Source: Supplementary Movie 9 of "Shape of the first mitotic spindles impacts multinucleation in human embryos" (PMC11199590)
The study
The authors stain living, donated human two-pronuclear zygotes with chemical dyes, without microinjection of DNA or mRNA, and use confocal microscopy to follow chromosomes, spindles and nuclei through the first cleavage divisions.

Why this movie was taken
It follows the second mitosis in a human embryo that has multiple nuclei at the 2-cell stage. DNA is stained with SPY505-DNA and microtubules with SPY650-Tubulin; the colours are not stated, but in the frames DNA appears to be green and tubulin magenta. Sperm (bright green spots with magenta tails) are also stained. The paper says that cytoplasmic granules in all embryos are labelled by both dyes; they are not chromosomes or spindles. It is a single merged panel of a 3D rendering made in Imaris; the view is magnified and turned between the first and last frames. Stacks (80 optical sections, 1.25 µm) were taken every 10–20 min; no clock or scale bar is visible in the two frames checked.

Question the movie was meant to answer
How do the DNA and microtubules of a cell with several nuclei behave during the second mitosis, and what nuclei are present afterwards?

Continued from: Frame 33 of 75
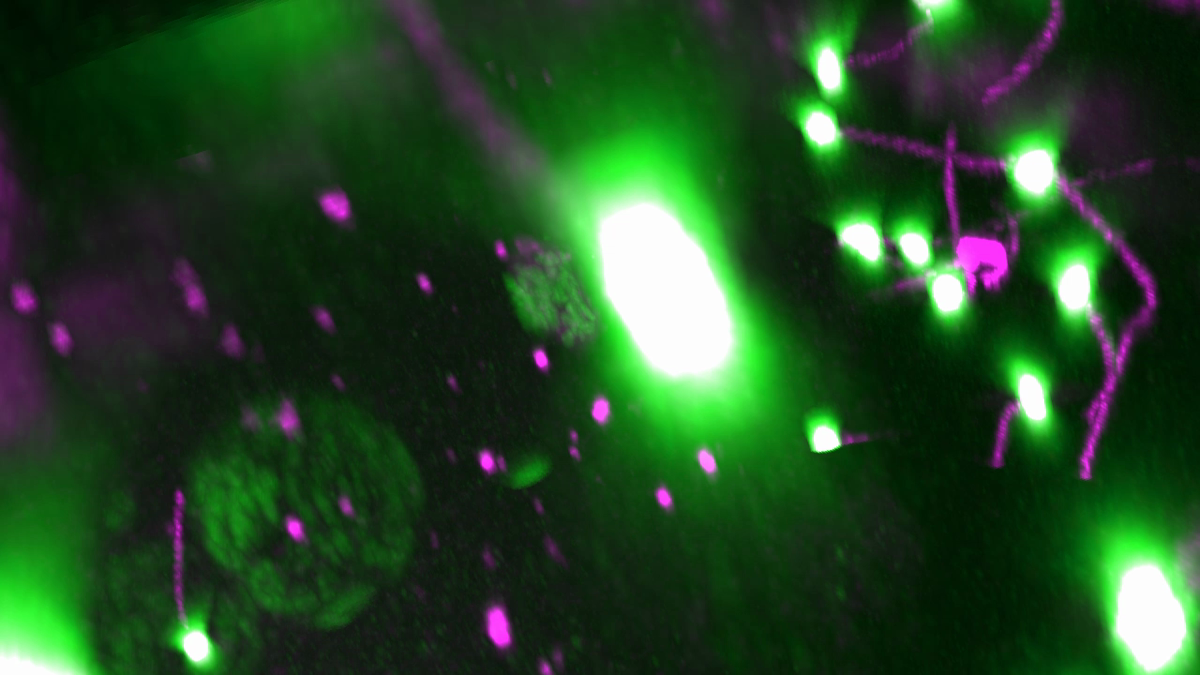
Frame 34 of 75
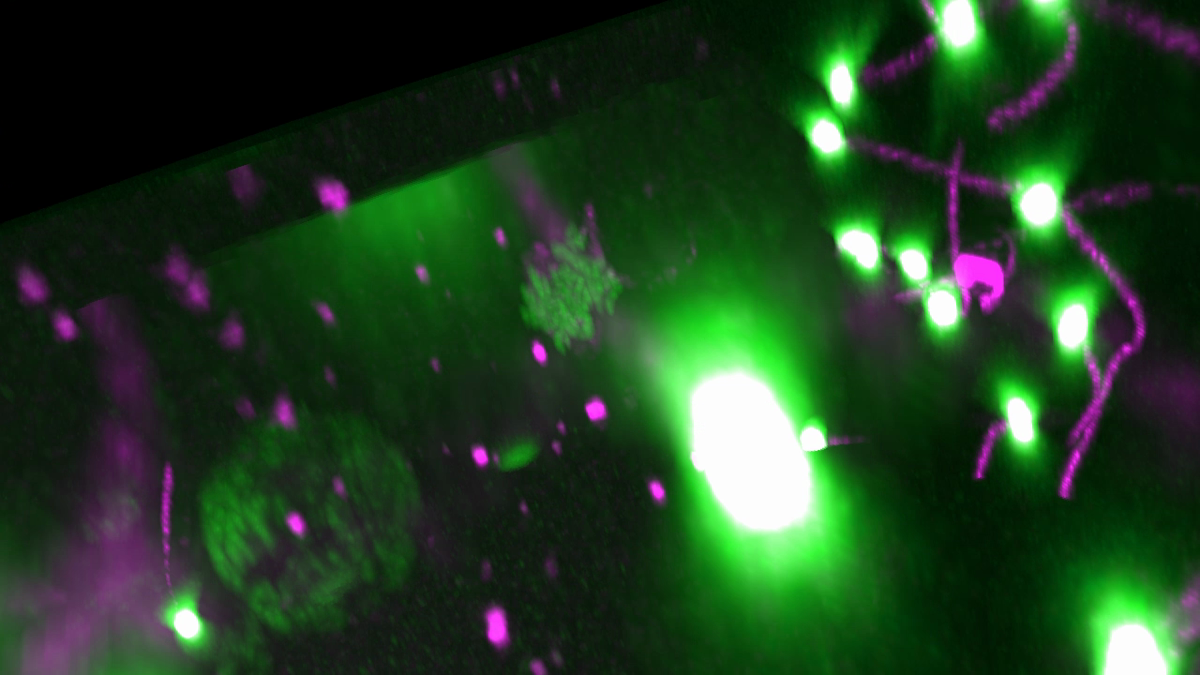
The second blastomere is still in prometaphase. With the foreground sperm no longer over it, its chromosomes appear as one continuous, ragged-edged mass of short, crisp rods pointing in varied directions, with no plate and no separating sisters. Granules shifted against one another at this step, so this is probably a newer stack and the rods may really have rearranged, though the sharper look comes mainly from the glare clearing.

Tubulin remains on the upper flank and faintly along the lower edge, which still allows two pole regions. The flank signal is less secure than I implied, however, because a blurred sperm tail crosses there. The narrow tubulin strand at the top of the mass, seen at the tail's base before the glare, is visible again. It descends the side of the mass to the point where a thin, beaded filament curves away, so strand and filament are probably one bent sperm tail rather than a tail and a separate microtubule bundle.

The sister blastomere's nearer nucleus is still round, with fine strands but no breakdown. A small, smooth DNA body between it and the mitotic chromosomes has joined neither. It may be a micronucleus, or a sperm head seen at another depth.

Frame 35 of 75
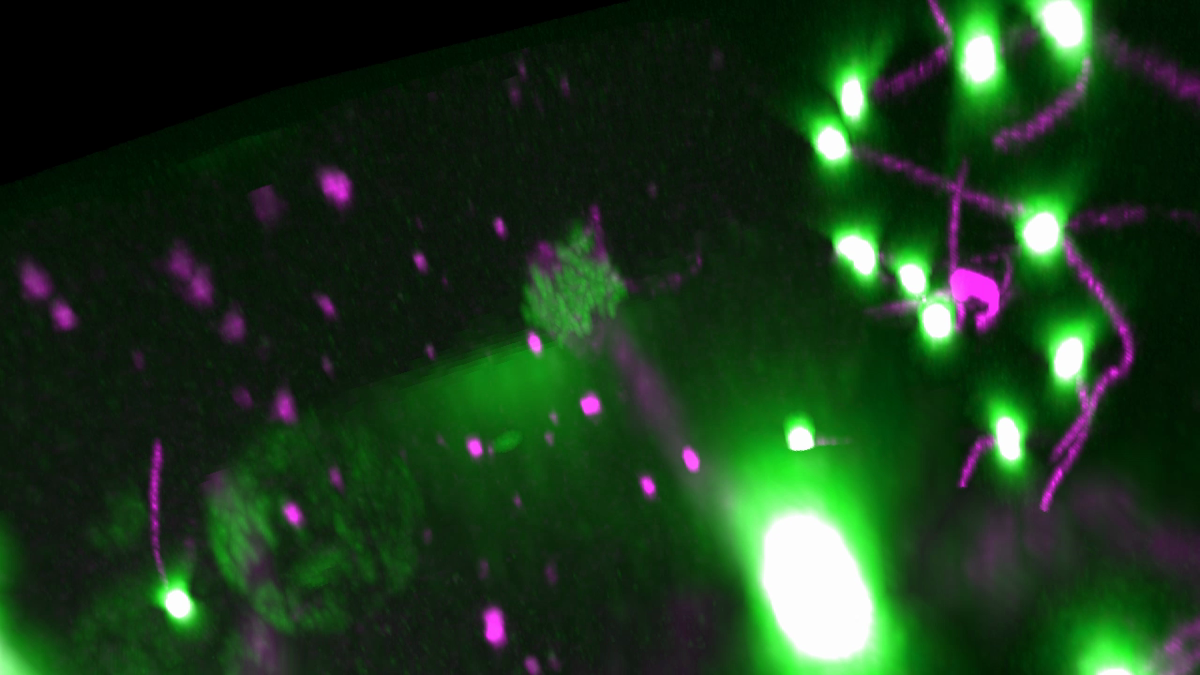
The second blastomere remains in prometaphase: its chromosomes are still one compact, ragged mass of short rods, with no plate and no separating sisters. The granules keep almost the same arrangement, so most of the change is viewing angle.

That angle helps with the microtubules. The blurred sperm tail no longer crosses the upper flank, yet the tubulin cap there persists, so the doubt in my last note can be largely dropped and a pole region at that site is again plausible. The narrow strand beside it also stayed attached as the blurred tail moved away, so it is no part of that tail. It runs down the side of the mass into the beaded filament, as expected if both belong to the fertilizing sperm's tail, bent near its base. The opposite edge now lies beneath the blurred tail, so a second pole cannot be judged.

The sister blastomere's nearer nucleus is still round. Its strands look patchier, but blur crosses it, so I would not call this condensation.

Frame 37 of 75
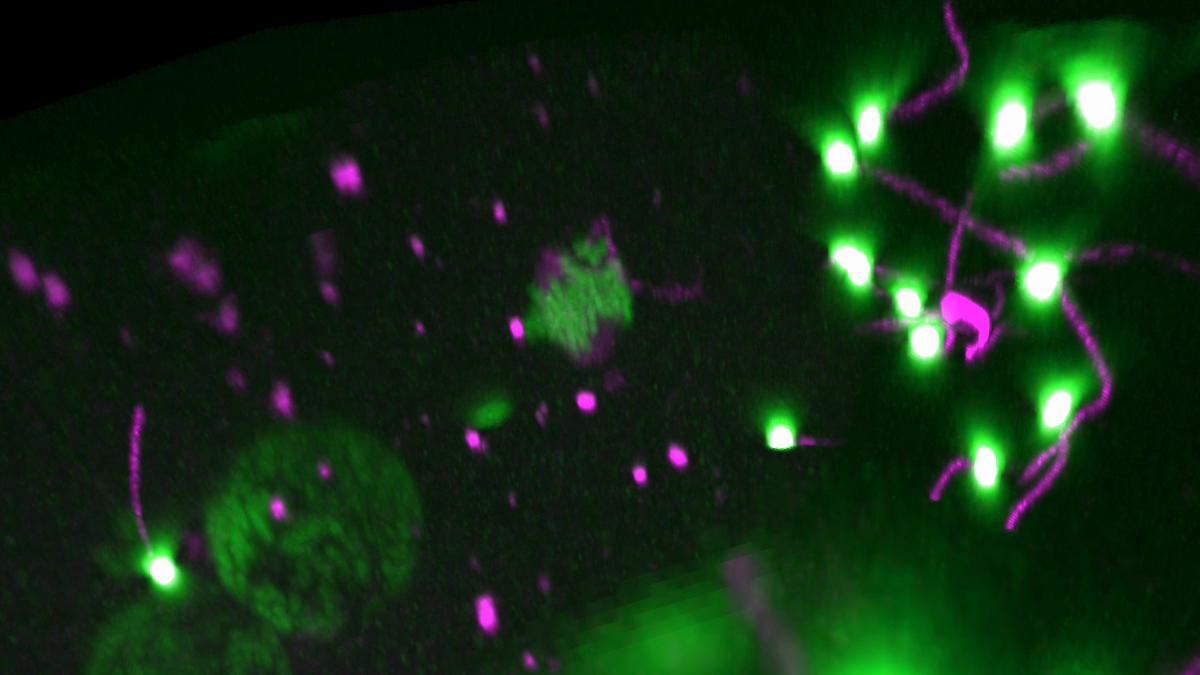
The second blastomere is still in prometaphase, but its spindle is easier to judge. First the foreground sperm's tail turned away and uncovered a tubulin cap on the lower edge, roughly across the mass from the upper-flank cap, with chromosome rods filling the space between. That is the arrangement expected of a bipolar spindle, so these two sites are now the best candidates for poles. Then the granules regrouped, marking a newer stack, and a small V-shaped group of rods stood apart from the mass on the side of the upper cap. These chromosomes are not yet aligned, perhaps because they are held mainly by one pole. The other rods are not in a plate either, and no sisters have separated. The tubulin strand beside the small group still leads into the presumed sperm tail, so I see no clear third pole.

The sister blastomere's nearer nucleus is smooth-edged and intact with fine strands, so the patchiness in my last note came from blur. The small, smooth DNA body remains apart from both and uncondensed.

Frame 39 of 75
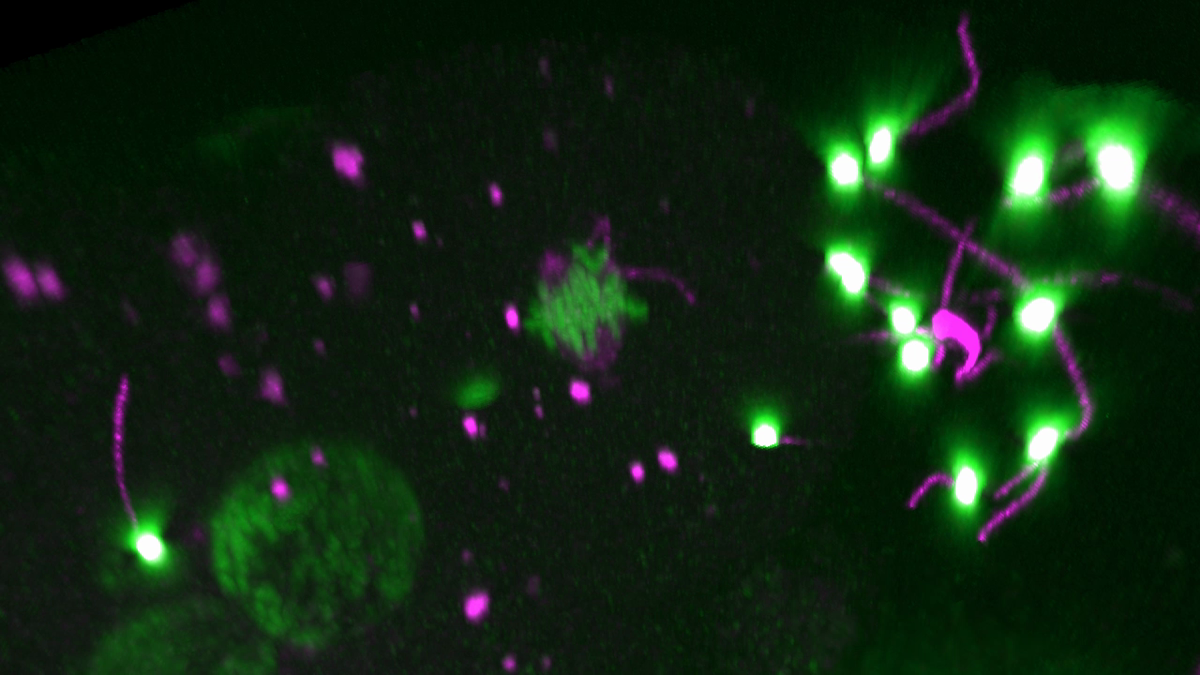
The second blastomere's spindle seems to be starting to order its chromosomes. Between the last two views rods came to jut out at both sides of the mass, with the upper-flank and lower tubulin caps on its two faces. The cytoplasmic granules regrouped and the presumed sperm tail bent at the same step, so this is probably a new stack rather than just a new angle. Microtubules from two poles pushing and pulling on kinetochores and arms would spread chromosomes this way, which strengthens the bipolar reading. The mass has not thinned from pole to pole, however, and the small group of rods still stands off toward the upper cap, so this is prometaphase with alignment only beginning.

The presumed sperm tail still leaves the chromosomes' side, away from both main caps, but the strand leading into it rises toward the upper cap, so which pole it serves is not settled. The small DNA body remains apart and smooth. The sister blastomere's nearer nucleus is intact, its chromatin rearranged but not clearly more condensed.

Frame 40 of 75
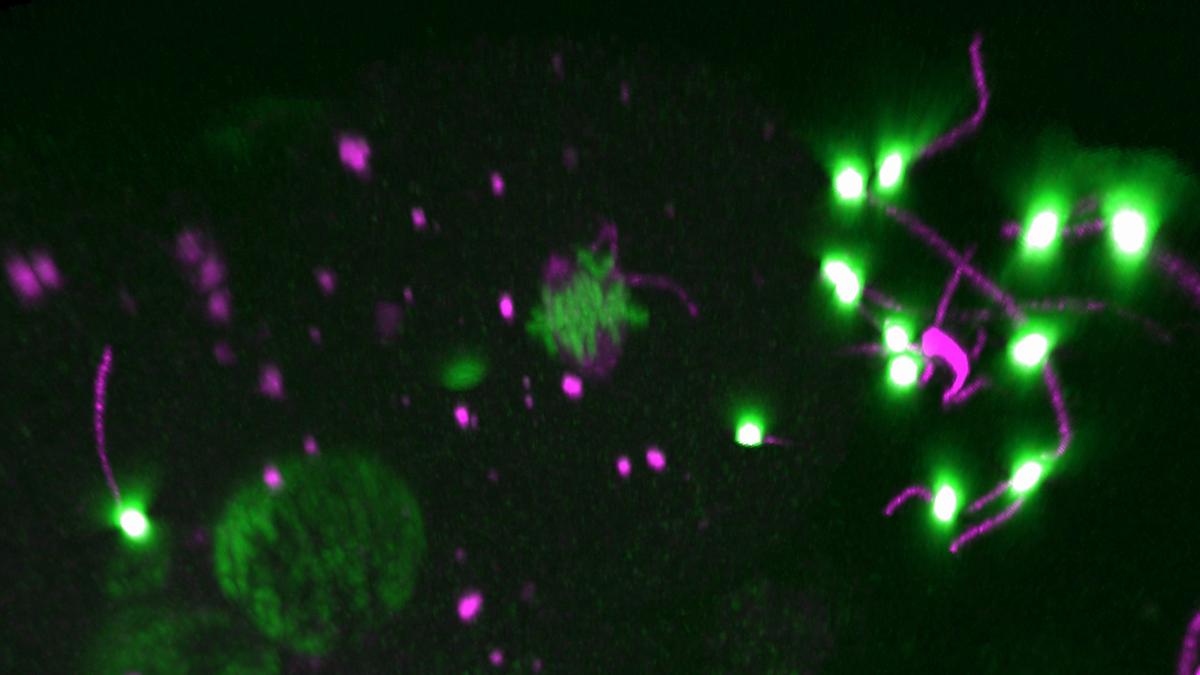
The second blastomere is holding its prometaphase arrangement, with no visible step toward a tight plate or sister separation. Its chromosomes still form an uneven band with rods jutting from both sides and a small group standing off toward the upper pole, and the upper-flank and lower tubulin caps remain on opposite faces. The granules, the presumed sperm tail and the surrounding sperm shifted together, so this is most likely the same stack from a slightly different angle. The caps surviving that turn modestly supports a bipolar spindle.

The new angle also supports the single-tail reading: the tubulin strand at the top still curves down the side of the chromosomes to where the presumed sperm tail begins, as one looped axoneme would, although overlap in depth could join them falsely.

The small DNA body remains smooth and unincorporated, and the sister blastomere's nearer nucleus is still intact, with no clear further condensation.

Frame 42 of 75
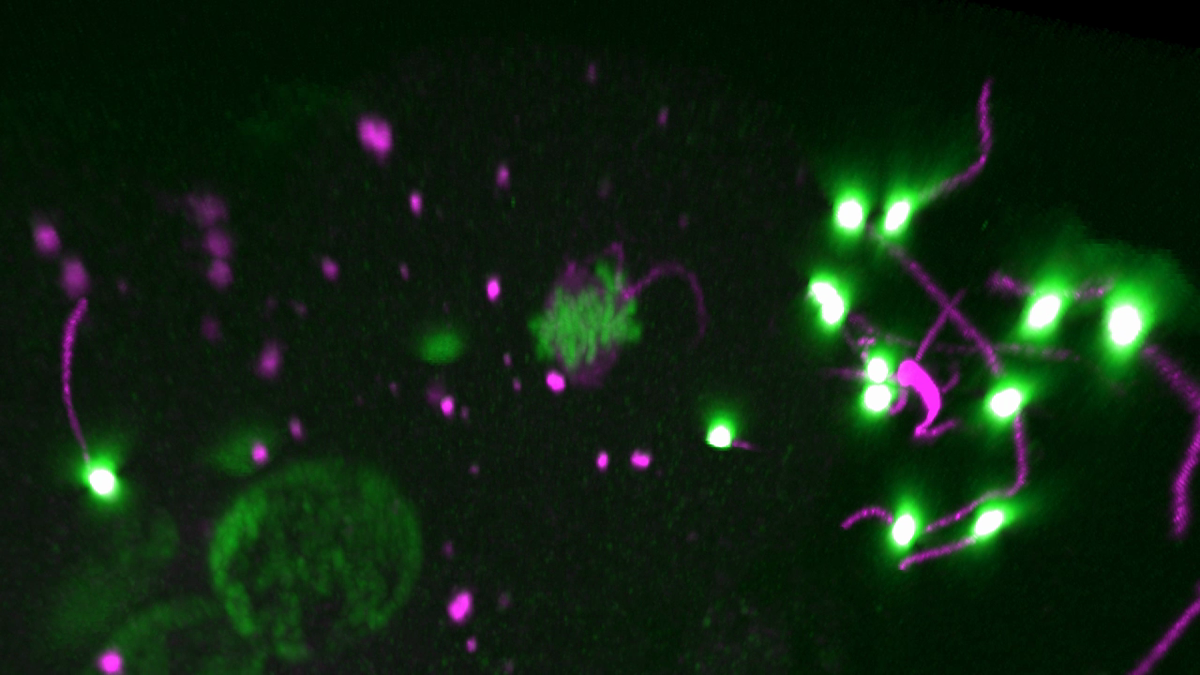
The second blastomere still holds its chromosomes in a late-prometaphase band, with no tight plate and no sister separation. Some granules shifted against their neighbours early in this interval, so a new stack is likely. The upper and lower tubulin caps persist on opposite faces of the band through that change, which further supports a bipolar spindle still working toward alignment. A small group of rods still projects from the band toward the upper pole, so not all chromosomes have congressed. The presumed sperm tail now appears as a longer arch, but it may simply lie flatter to the view; the tubulin strand at the top still meets its base.

The sister blastomere's nearer nucleus looks different: its chromatin is brighter along the rim and the interior has darker gaps. That could be early prophase, with chromosomes condensing against an intact envelope as in the second blastomere earlier, but the turning view could also reveal this. A small, smooth DNA body now shows beside this nucleus. It could be a micronucleus of that group, but it resembles the other small body and could equally be a sperm head outside the cell. The other body still lies apart from the spindle.

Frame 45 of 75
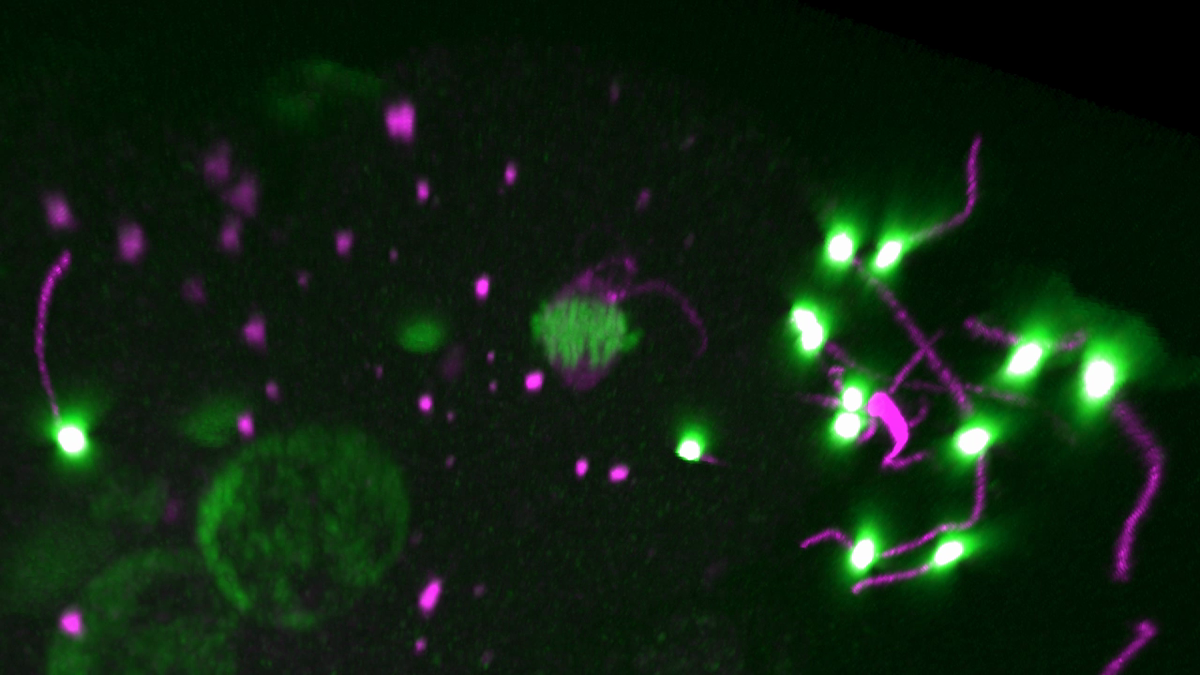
The second blastomere's last clearly outlying chromosomes have joined the others, and together they now form a recognisable near-metaphase plate on an apparently bipolar spindle. Between two successive stacks the small group that projected toward the upper pole was drawn into the band, which became about a tenth thinner from pole to pole. This is what congression looks like once kinetochores gain attachments to both poles, although attachments are not visible. Turning alone is an unlikely cause: granules regrouped at that step, and comparable turns within a single stack left the thickness unchanged. The rods run roughly parallel from one tubulin cap to the other, and the lower cap now tapers like a spindle pole. A small knot still juts from one end of the band, so alignment may be incomplete; no sisters have separated.

The upper cap is broader and less focused. The strand at the top now blends into it and loops out into the presumed sperm tail, so the tail is probably anchored near that pole.

The small DNA body remains outside the plate. The sister blastomere's nearer nucleus has a more even interior again, which weakens my suggestion of early prophase.

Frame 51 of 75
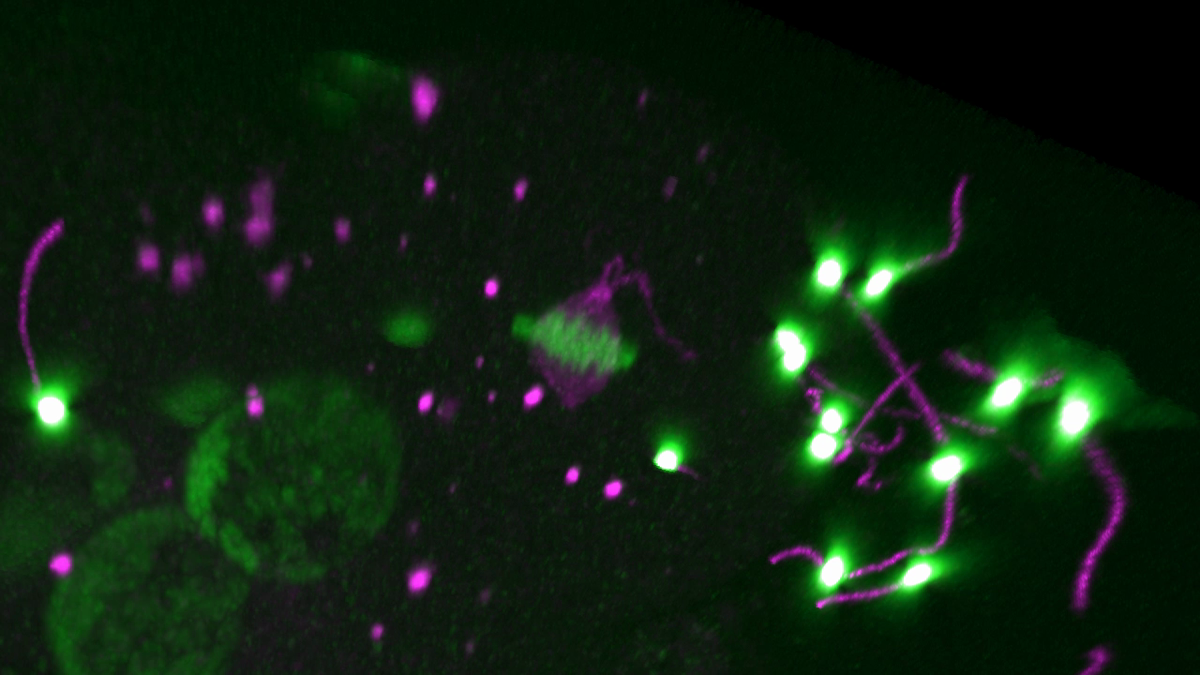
The second blastomere has reached metaphase or very nearly so, with its chromosomes on one bipolar spindle. The tubulin caps have sharpened into two tapering half-spindles joined across a straight chromosome band, as expected when motors and crosslinkers focus microtubule minus ends at the poles. The band also thinned by about a quarter from pole to pole. The view had almost stopped turning while granules regrouped at most steps, so the spindle itself is tightening and tilting over several stacks.

The upper half-spindle now narrows toward the base of the presumed sperm tail, and no third pole is visible. In human zygotes the incorporated sperm axoneme is known to associate with one spindle pole during mitosis [PMC5992222]. The attachment here fits a tail still linked to a sperm-derived centriole one division later, though the centriole itself is unlabelled.

Dense DNA knobs project from both ends of the plate, perhaps chromosomes at the spindle's edge with incomplete alignment. No sisters have separated. The small DNA body remains outside and would miss this division. The sister blastomere's nearer nucleus stays intact, its chromatin concentrated along one side.

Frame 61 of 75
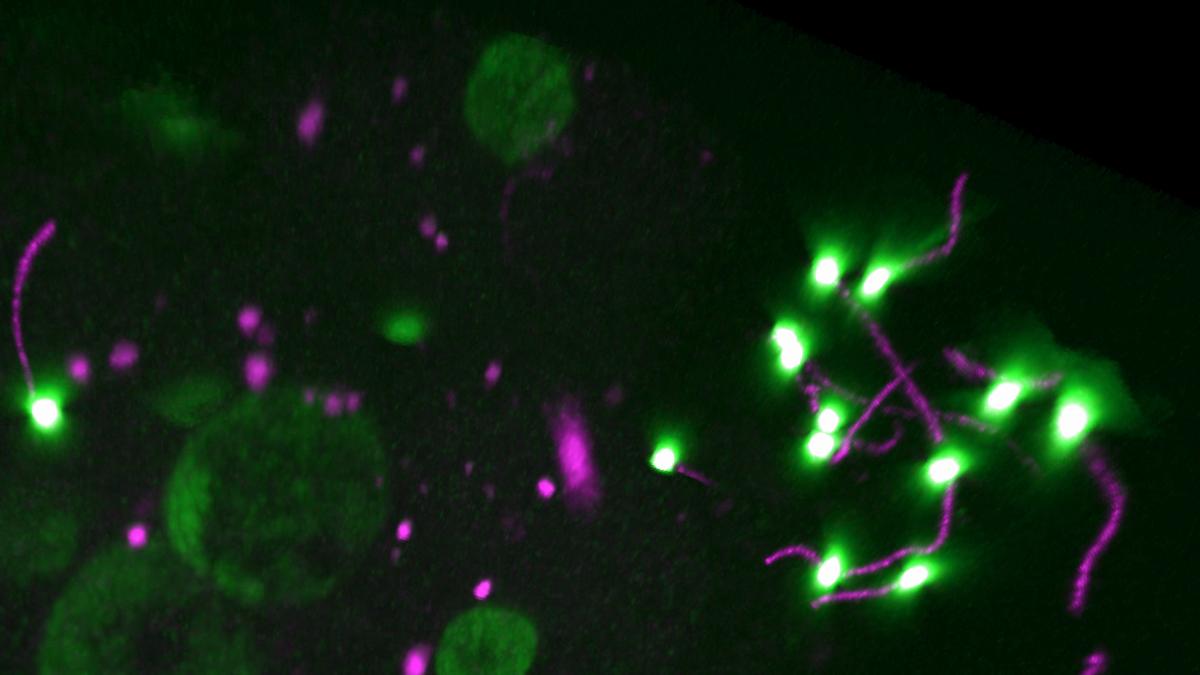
The second blastomere has divided its shared chromosome set, rebuilt one visible nucleus in each daughter, and started to cleave. First, two parallel chromosome bands separated across a tubulin-rich midzone, marking anaphase. The sets then moved apart, compacted and rounded into nuclei, which have since enlarged with smoother, more dispersed chromatin, as expected when envelopes re-form and import resumes. The surrounding sperm barely shifted, so this is real movement. No lagging chromosome is evident, so the knobs at the plate's ends apparently joined the two sets. This shows chromatin joining, not correct chromosome numbers.

As the sets became nuclei, the cytoplasm's faint tubulin haze pinched in on the sperm-facing side, level with the midzone, and deepened into a cleft between two rounded lobes with one nucleus each. This is the cleavage furrow. The midzone microtubules narrowed into a bright bundle at the same time, probably a midbody precursor squeezed by that furrow. The presumed sperm tail went with the upper nucleus, supporting its link to that pole.

The small DNA body kept its place beside the sperm while granules moved past, which weakens a micronucleus reading; a sperm head at another depth is more likely. The sister blastomere's nuclei remain intact.

